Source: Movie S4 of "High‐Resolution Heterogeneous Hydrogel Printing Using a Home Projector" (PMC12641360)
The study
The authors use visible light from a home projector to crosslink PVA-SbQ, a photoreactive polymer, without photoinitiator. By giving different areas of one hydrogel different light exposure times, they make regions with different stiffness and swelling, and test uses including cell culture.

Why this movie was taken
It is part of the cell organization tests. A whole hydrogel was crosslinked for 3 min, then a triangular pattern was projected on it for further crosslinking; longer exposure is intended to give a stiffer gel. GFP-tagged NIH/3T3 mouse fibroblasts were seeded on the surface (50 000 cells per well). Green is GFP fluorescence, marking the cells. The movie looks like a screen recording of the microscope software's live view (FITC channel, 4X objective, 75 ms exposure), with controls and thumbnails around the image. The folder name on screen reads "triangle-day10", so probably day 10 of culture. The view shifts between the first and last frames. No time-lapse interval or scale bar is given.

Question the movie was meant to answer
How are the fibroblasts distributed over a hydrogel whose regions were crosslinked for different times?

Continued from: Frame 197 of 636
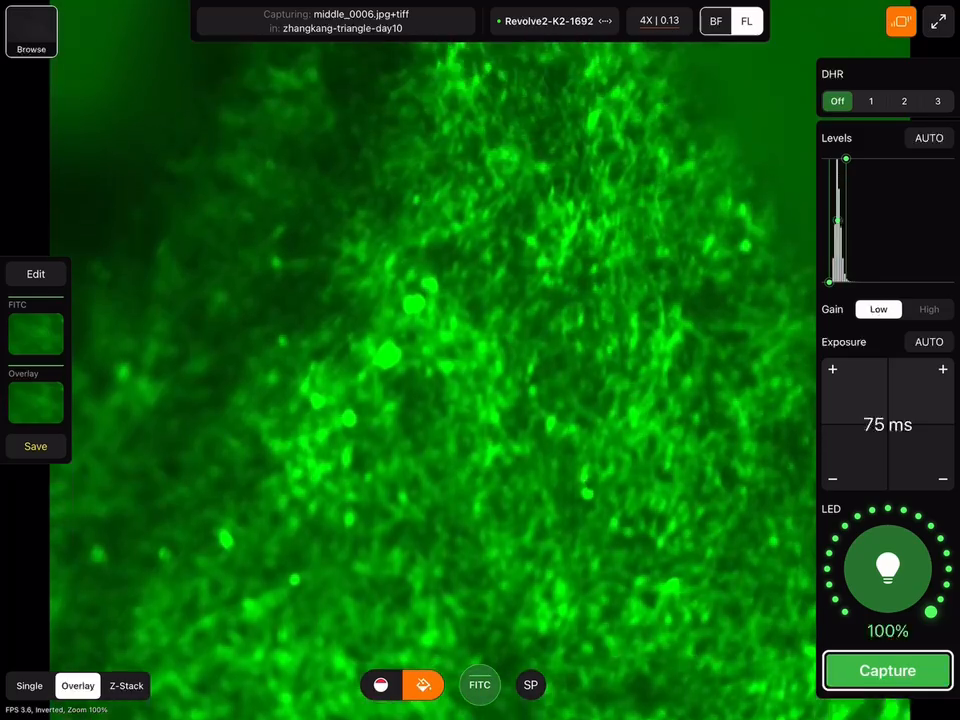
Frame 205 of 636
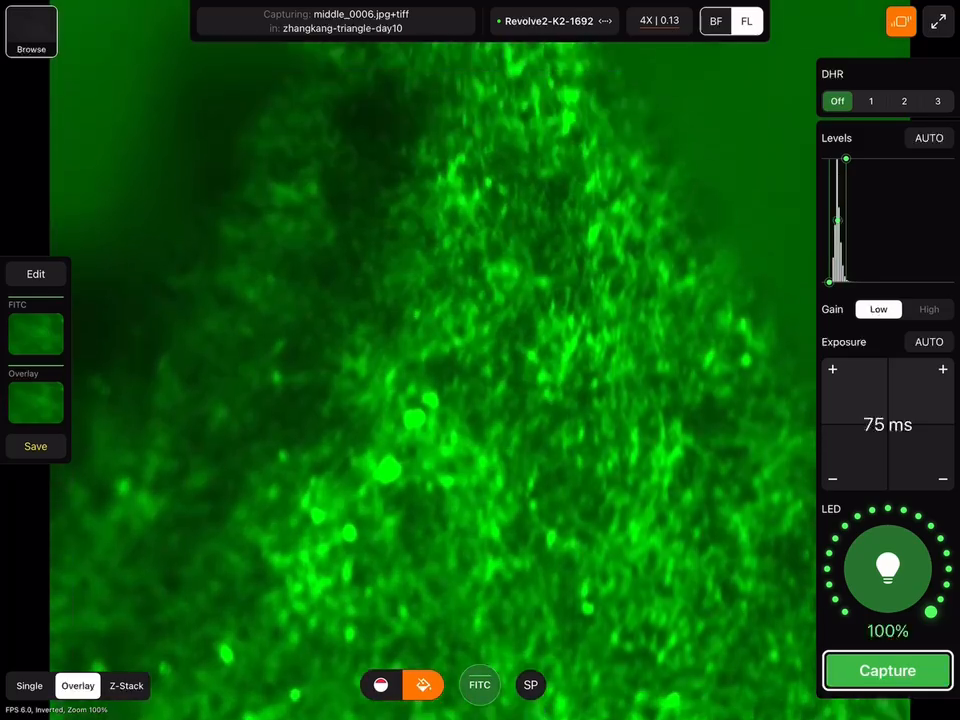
The fibroblasts keep the same neighbours as the stage carries the view back toward the tip, slowly and then faster, so no crawling or division is shown. Briefly, between the faster movements, cells in the narrower part sharpen into slender spindles and branched forms pointing several ways, then streak along the direction of travel. The travel runs along the triangle's long axis, so it exaggerates alignment in the fast frames. The long-axis bias persists where the stage is nearly stopped, as it did during the preceding rest, so part of it is real. It is far from uniform. A region many cells wide would give its interior cells few edge cues, leaving their orientation largely to neighbours and local gel relief.

The dark patch near the dim flank comes back into view with faint cells on both sides, so it lies within the occupied area. Beyond the bright flank, cells still give way to background along a fairly straight border, so confinement remains clearer than guidance. The clumps keep their spacing.

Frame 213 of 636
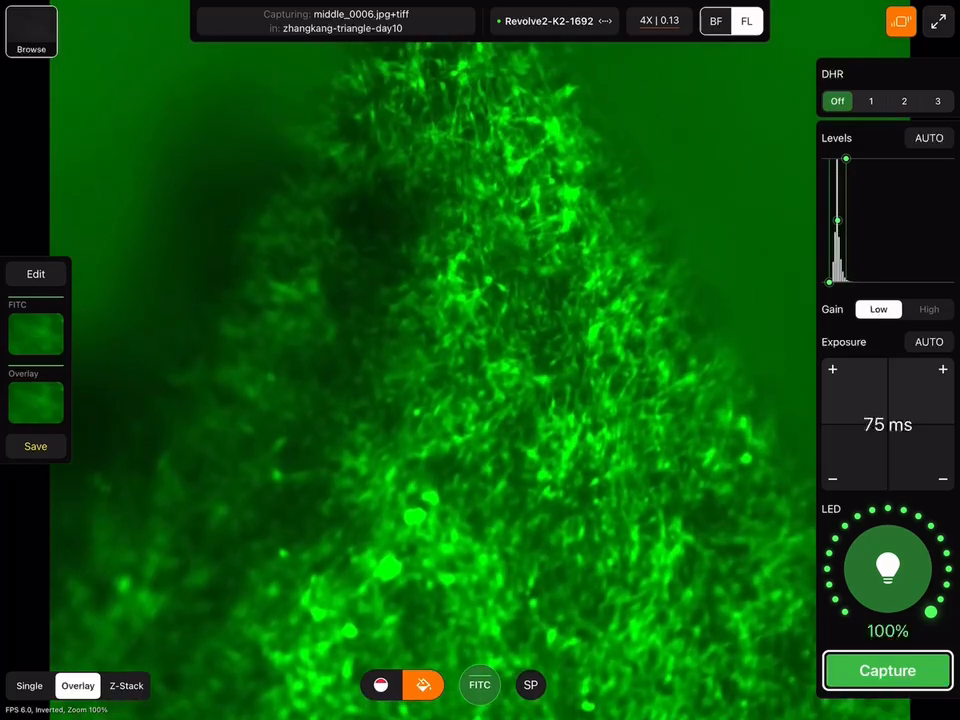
The fibroblasts keep the same neighbours, and the clumps keep their spacing, as the stage drifts back toward the tip, almost pausing midway. With travel blur mostly gone, cells near the tip and in mid-wedge resolve into a branched mesh. Groups of slender spindles between the clumps and bright flank still run roughly along the long axis, while neighbouring cells point elsewhere. The alignment is therefore real but patchy, as local contact guidance between crowded cells would produce.

Cells around the clumps and toward the base stay soft even when the travel is slowest, and a dim, blurred fringe borders the bright flank. The occupied surface therefore probably undulates and may curve away at its edge, as unequal PVA swelling could cause. Layered cells are an alternative. This relief limits what brightness can say about cell density.

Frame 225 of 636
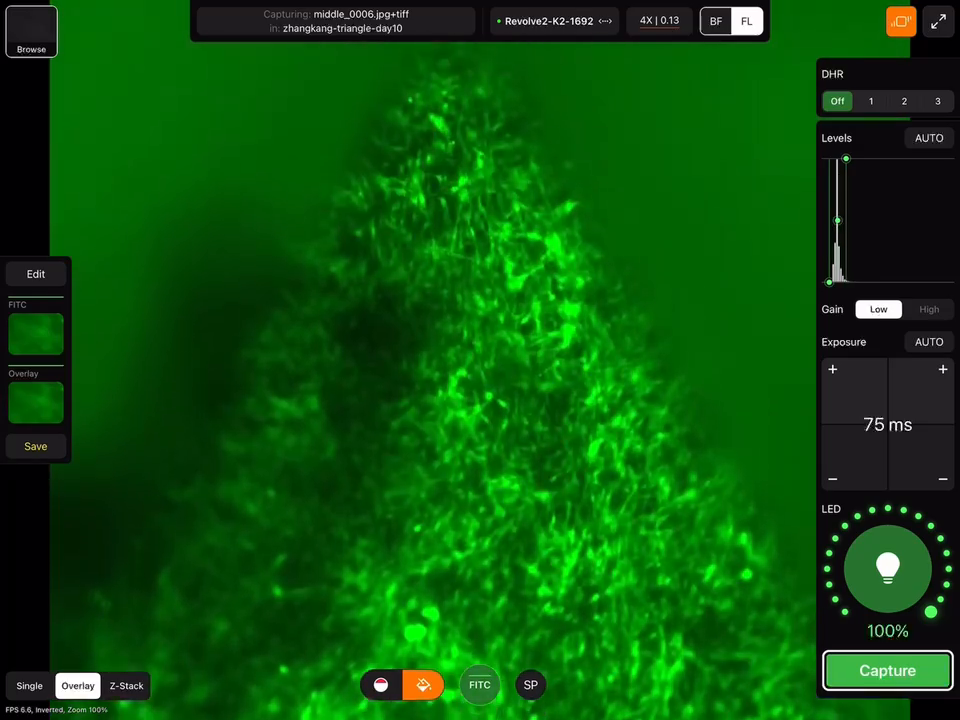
The fibroblasts still do not visibly reorganise: clusters and clumps keep their spacing as the stage drifts steadily toward the tip, and no cell is seen crawling, dividing or detaching.

This view brings the colony's overall shape together again. Both flanks converge on the tip, and faint cells on the dim side reach a boundary that roughly mirrors the bright flank. The dark patch is therefore enclosed by occupied gel, and the colony fills a fairly symmetric triangle despite its uneven brightness. Because the patch is much darker than gel without cells, local blocking of light is a better explanation than failure of one whole side to support cells.

Spread cells persist into the narrowing tip, where only a few fit across, so adhesion probably follows the extra crosslinking even at that finer scale. They mix long-axis spindles with oblique and branched forms, so narrowing does not visibly impose one orientation. The extreme tip is still soft, which leaves its exact boundary uncertain.

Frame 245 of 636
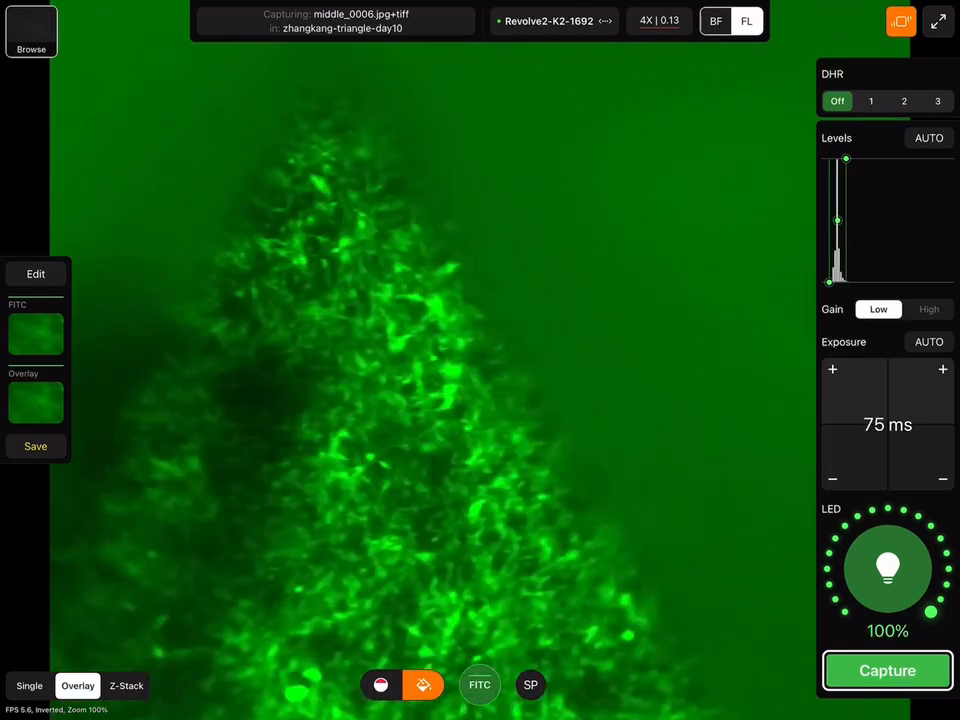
The fibroblasts hold their mesh unchanged. The stage carries the colony a short way and then rests, and during that rest no cell visibly crawls, divides or detaches. The whole layer then moves sideways together, and the softer, drawn-out cells in the current frame are motion blur.

During the rest, GFP brings out fine processes: near the tip, bright cells border an open pocket and seem joined by thin strands, while one nearby cell extends several slender arms. Cells with that shape are well spread, so they probably have a firm hold on the gel as well as contact with neighbours. Tension across such contacts could keep the pockets open, although uneven seeding remains possible.

The last move exposes more gel beyond the bright flank. Cells thin out over a narrow, fairly straight fringe, with none resolvable farther out. This extends the evidence for confinement, but gel at another height could still hide sparse cells.

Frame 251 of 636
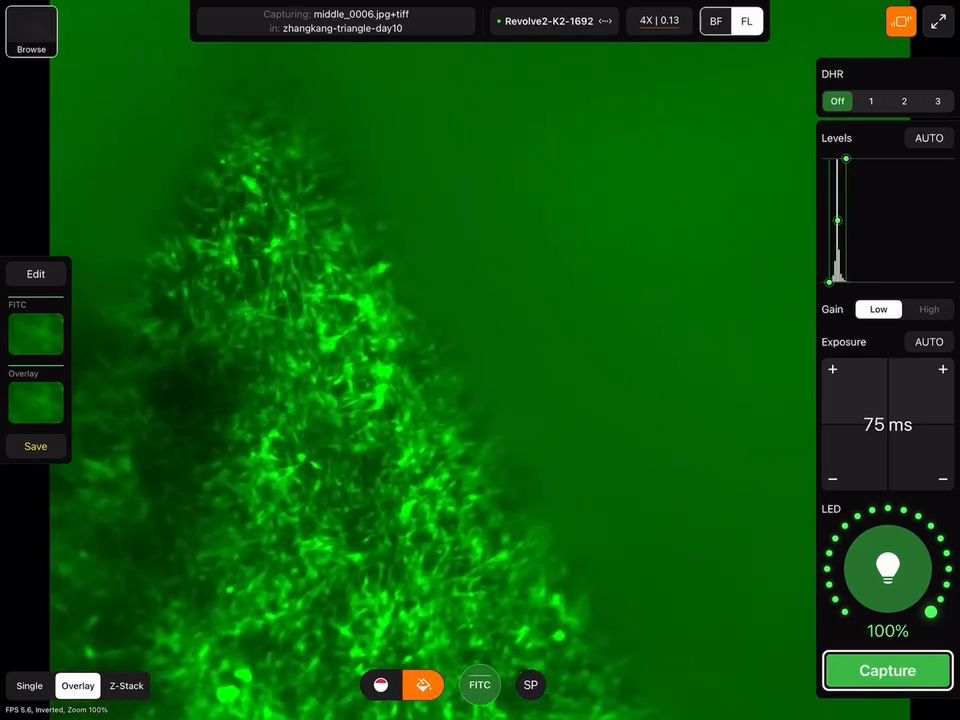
The fibroblasts show real but local alignment. As the sideways stage travel slows, groups of slender spindles sharpen between the clumps and the bright flank, and many run roughly along the wedge's long axis. That is across the direction of travel, so motion blur cannot have drawn them out this way, which supports patchy alignment over a pure blur artefact. Oblique and branched cells lie beside them, as expected if crowded neighbours guide one another more than the distant pattern edges do.

The dim mid-wedge pocket now shows fine, faint spindles crossing it, so I overstated how open such pockets are. Those cells may lie slightly lower, be thinner, or express less GFP; contraction opening true gaps is less needed there.

Every recognisable cluster keeps its neighbours, and no crawling or division is shown. More gel beyond the bright flank enters the view, still without resolvable cells, while the dark patch and dim flank remain blurred.

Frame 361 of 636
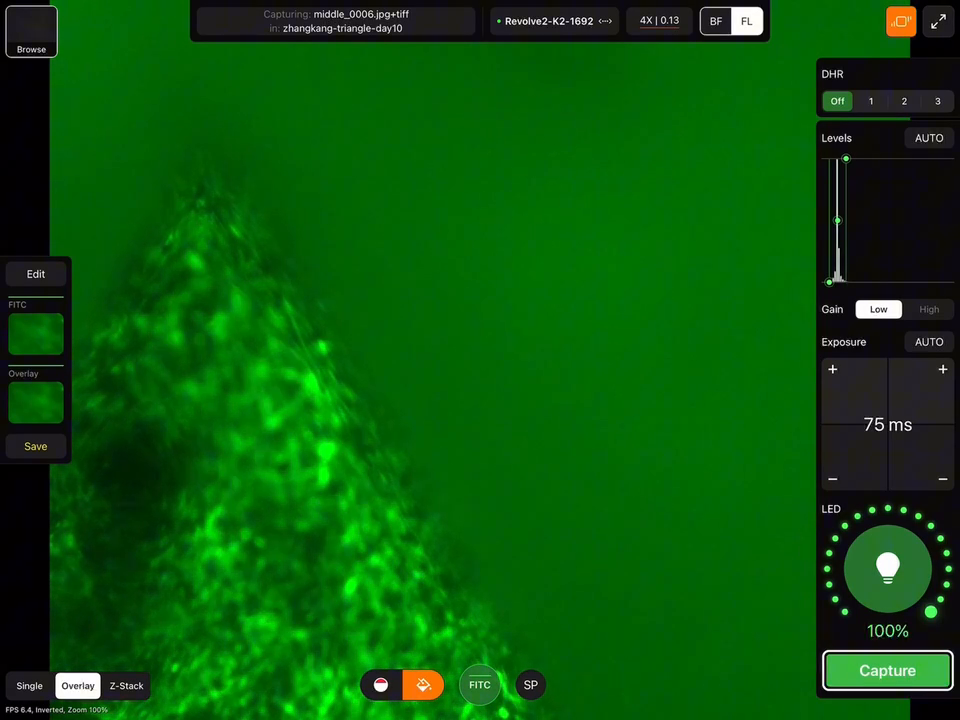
The fibroblasts along the bright flank come into focus after the interior, so the colony's edge does not lie in the same focal plane. After several more stage moves the view stops, and focus first dips one way and returns, then moves the other way. On that second move the mid-wedge clusters blur first, cells toward the base sharpen and then blur, and fine, nearly parallel strands appear along the straight border and at the extreme tip. The surface is therefore curved, with interior, base and edge at successive heights. In a related case, less exposed GelMA sat 11 µm higher than its neighbour because it swelled more [PMC9294371]. A step visible at 4X, where depth of field is tens of micrometres, would probably be larger.

The edge-parallel look needs caution. One bright border cell points across the edge at interior focus, becomes round, and then starts to lengthen along the edge, while interior spindles keep their direction. A cell cannot turn and reshape like that during a focus change, so bending of light at a sloped or refractive gel edge probably stretches these cells optically. In other work, 3T3 fibroblasts do align along pattern boundaries [PMC8478414], so some of the alignment may be real.

Cells occupy nearly the whole point. At this rim focus, none resolve just outside the bright flank, which strengthens confinement there. No cell visibly crawls or divides.

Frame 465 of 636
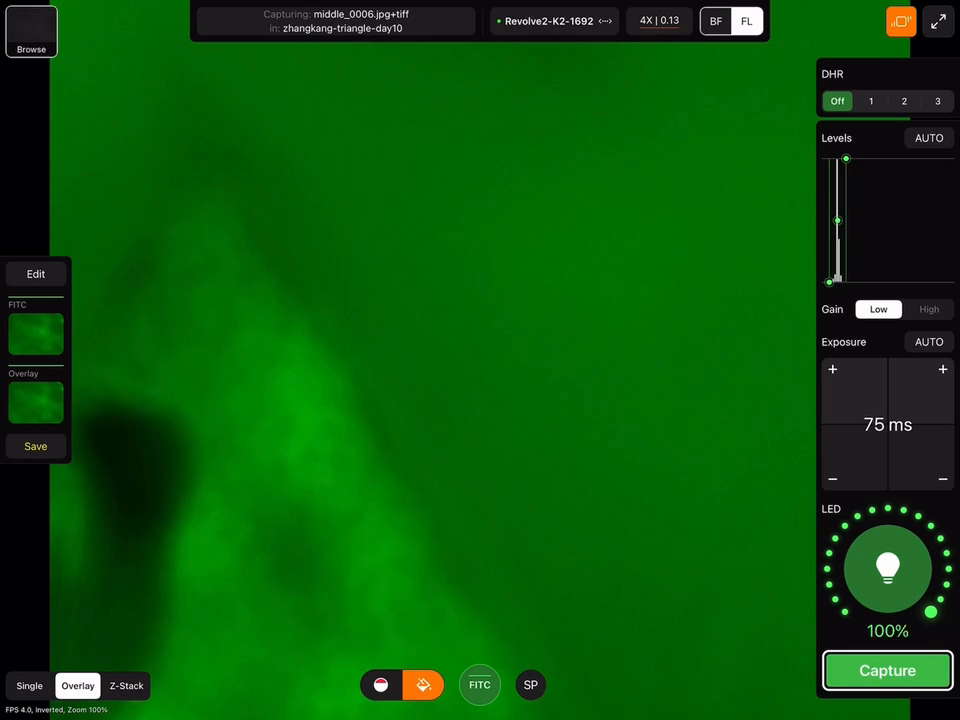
The fibroblasts do not disperse here; a long focus sweep carries the focal plane out of their layer. The already soft interior clusters merge into a glow, while a few slender strands stay crisp and parallel to the bright flank before they blur too. This order fits a rim displaced from the interior in the direction of the sweep. The same bright border cell that was nearly round now becomes a thin line along the edge, more than five times longer than wide, before it fades. That growing stretch supports an optical distortion by the gel edge, so these strands cannot be read as cell shapes. A thin, straight dark line just outside the flank outlasts the cell detail, consistent with a physical or refractive step in the gel, perhaps from unequal swelling.

The dark patch sharpens and darkens as the cells fade, to about a fifth of the cell-free gel's brightness. It is therefore probably something at another height blocking light, such as a fold, bubble or debris, so cells there may be hidden rather than missing. The screen reads "inverted"; if so, a blocking object should lie on the objective side of the cells, which would make the sweep, and the rim, lie toward the objective. This is a guess.

No cells come into focus beside the bright flank, and the background there stays flat, without the glow that the defocused colony gives. Hidden cells there are unlikely. The diffuse zone beyond the tip is out of view and is not tested.

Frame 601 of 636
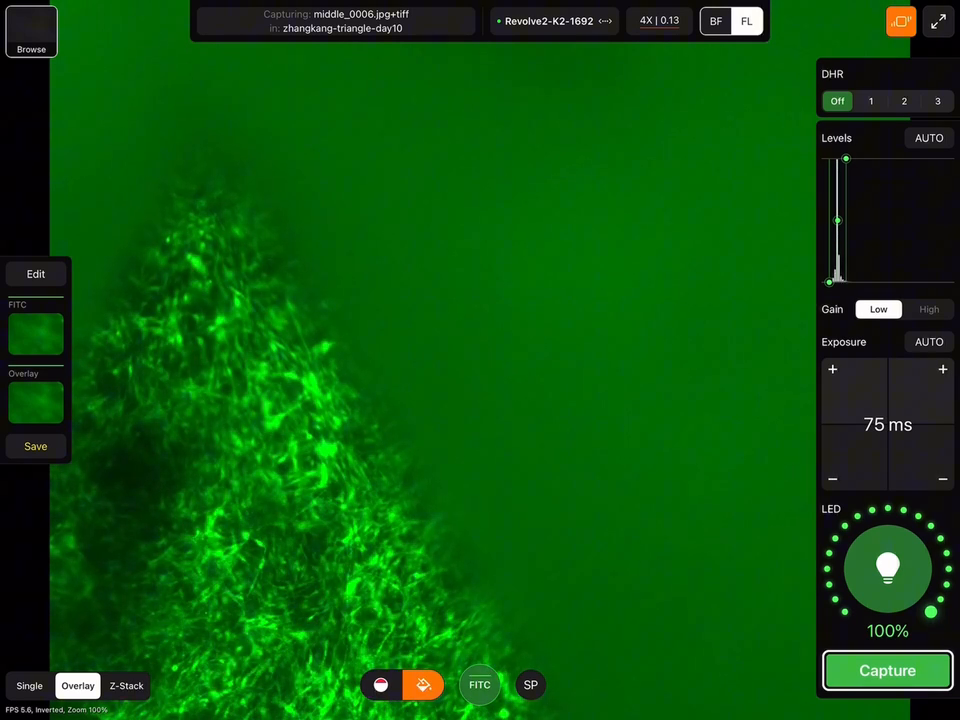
The fibroblasts return to view in the same arrangement as the focus sweep reverses with the stage still, so their disappearance was purely optical. The order also reverses: the thin dark line outside the bright flank sharpens first, then the edge-parallel strands and extreme tip, and finally the interior mesh as the tip softens. This repeat makes a real height difference between edge and interior more convincing. Unequal PVA swelling at the exposure boundary could produce it, though the direction of the step remains uncertain.

The bright border cell also reverses its change: from a line along the edge, through a round spot, to a shape pointing across the edge. Reversible turning that follows focus is optical, so how the border cells really lie remains unresolved.

Interior cells now look fairly crisp from near the tip through the widening body, but not equally: cells nearer the base recover earlier than those in mid-wedge, so the surface still curves. Fine spindles fill the dim mid-wedge pocket, and attached cells reach into the softened margins of the dark patch. That supports an obstruction at another height, although its centre could still be sparse. Beside the bright flank no cells resolve on this second pass either, so confinement holds there across the focal range sampled.

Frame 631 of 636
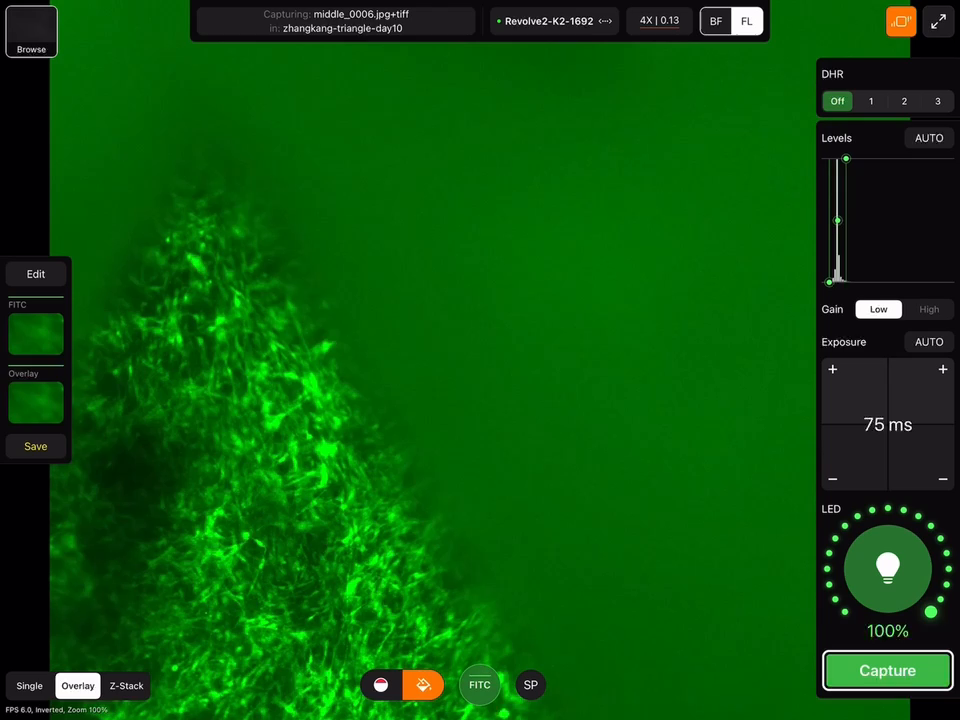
The fibroblasts hold their arrangement to the end: with the stage still, every recognisable spindle and cluster keeps its place and neighbours, and none visibly crawls, divides or detaches. Detail improves slightly across the whole view, most in mid-wedge and least toward the base, as the image settles after the sweep, while the extreme tip stays soft. This again fits an edge at a different height from the interior, though the step's direction is still unknown.

The movie therefore shows a settled distribution: a dense, spread layer fills the triangle, with no cells resolved on the surrounding gel in view. Firmer anchorage on the more crosslinked PVA, reinforced by cell division, is a probable cause. Altered protein adsorption, surface relief or earlier loss of cells outside could produce the same pattern, and telling them apart would need earlier time points and stiffness measurements. The dark patch still hides whether cells lie at its centre, and the diffuse zone seen earlier beyond the tip was never brought into focus.

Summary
NIH/3T3 fibroblasts need anchorage: integrins bind proteins adsorbed on or secreted onto the gel, and actomyosin pulls on those contacts. In other work, 3T3 cells spread more on stiffer substrates [PMC6369430]. Here, probably at day 10, GFP shows a settled colony. Frame 1 shows spread cells crowded into a wedge. Stage travel then reveals background and a diffuse brighter zone beyond the tip (101–113), a near-continuous layer in the widening body (145–197), and both flanks converging on the tip (225). Bright rounded clumps appear deep in the triangle from frame 145.

With the stage still, a focus sweep fades all cells by 465 and restores the same arrangement by 601, so that disappearance was optical. Mid-wedge, base, border and tip sharpen at different focus, so the occupied surface is curved. Neighbours stay together through 631; no cell visibly crawls, divides or detaches. Changes during the movie come from stage, focus and image settling, probably over too short a time for cell migration, and the real interval is unknown.

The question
The movie answers partly. Fibroblasts are dense and spread throughout a triangular region, and none can be resolved on the surrounding gel. Frames 1, 145, 225 and 245 show the shape and flanks, and frame 197 the occupied interior. The evidence for absence is strong beside the bright flank: through the whole sweep (361–601) nothing sharpens there and the background stays flat. It is weak beyond the tip, where the mottled zone (109–113) is about as bright as the defocused colony at 465 and was never focused, so out-of-focus cells remain possible there. That the colony matches the extra-exposed area is inferred from its shape, since the pattern is not shown. Stiffness was not measured, and one late time point cannot separate selective attachment, growth, migration or loss outside. A dark patch, much darker than cell-free gel, probably blocks light and hides part of one side.

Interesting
1. A curved colony surface with a distorting edge (343–397, 559–601). Border cells focus separately from the interior, so a height difference is fairly sure. Their edge-parallel shape is not: one border cell points across the edge at interior focus, becomes round, then stretches along the edge, and reverses on the way back, while interior spindles keep their direction. A sloped or refractive gel edge probably causes this, perhaps from unequal swelling, as seen between GelMA areas [PMC9294371]. 3T3 cells do align along pattern boundaries elsewhere [PMC8478414]. Confocal profiling of cell-free and seeded gels, with beads and actin staining at the edge, would separate the two.

2. Rounded clumps inside the triangle (145–197). Several are wider than a spindle and one is lobed, suggesting aggregates. Confidence is moderate, because saturated signal enlarges them. Cell-cell adhesion exceeding grip on the gel is one cause, but 3T3 cells are reported to interact little with each other [PMC8478414], so unspread seeding clumps are a serious alternative. Nuclear and viability stains, plus imaging from seeding, would distinguish these.

3. Patchy interior alignment (185, 251, 269). With the stage at rest, about half of the oriented signal inside the bright flank lies within 30 degrees of the long axis, against a third by chance, and the bias fades toward the dim side. It persists after sideways travel and through modest defocus, so it is not motion blur. Contact guidance between crowded cells or a distant edge effect could cause it. Actin staining and orientation maps across triangle widths and cell densities would separate these.

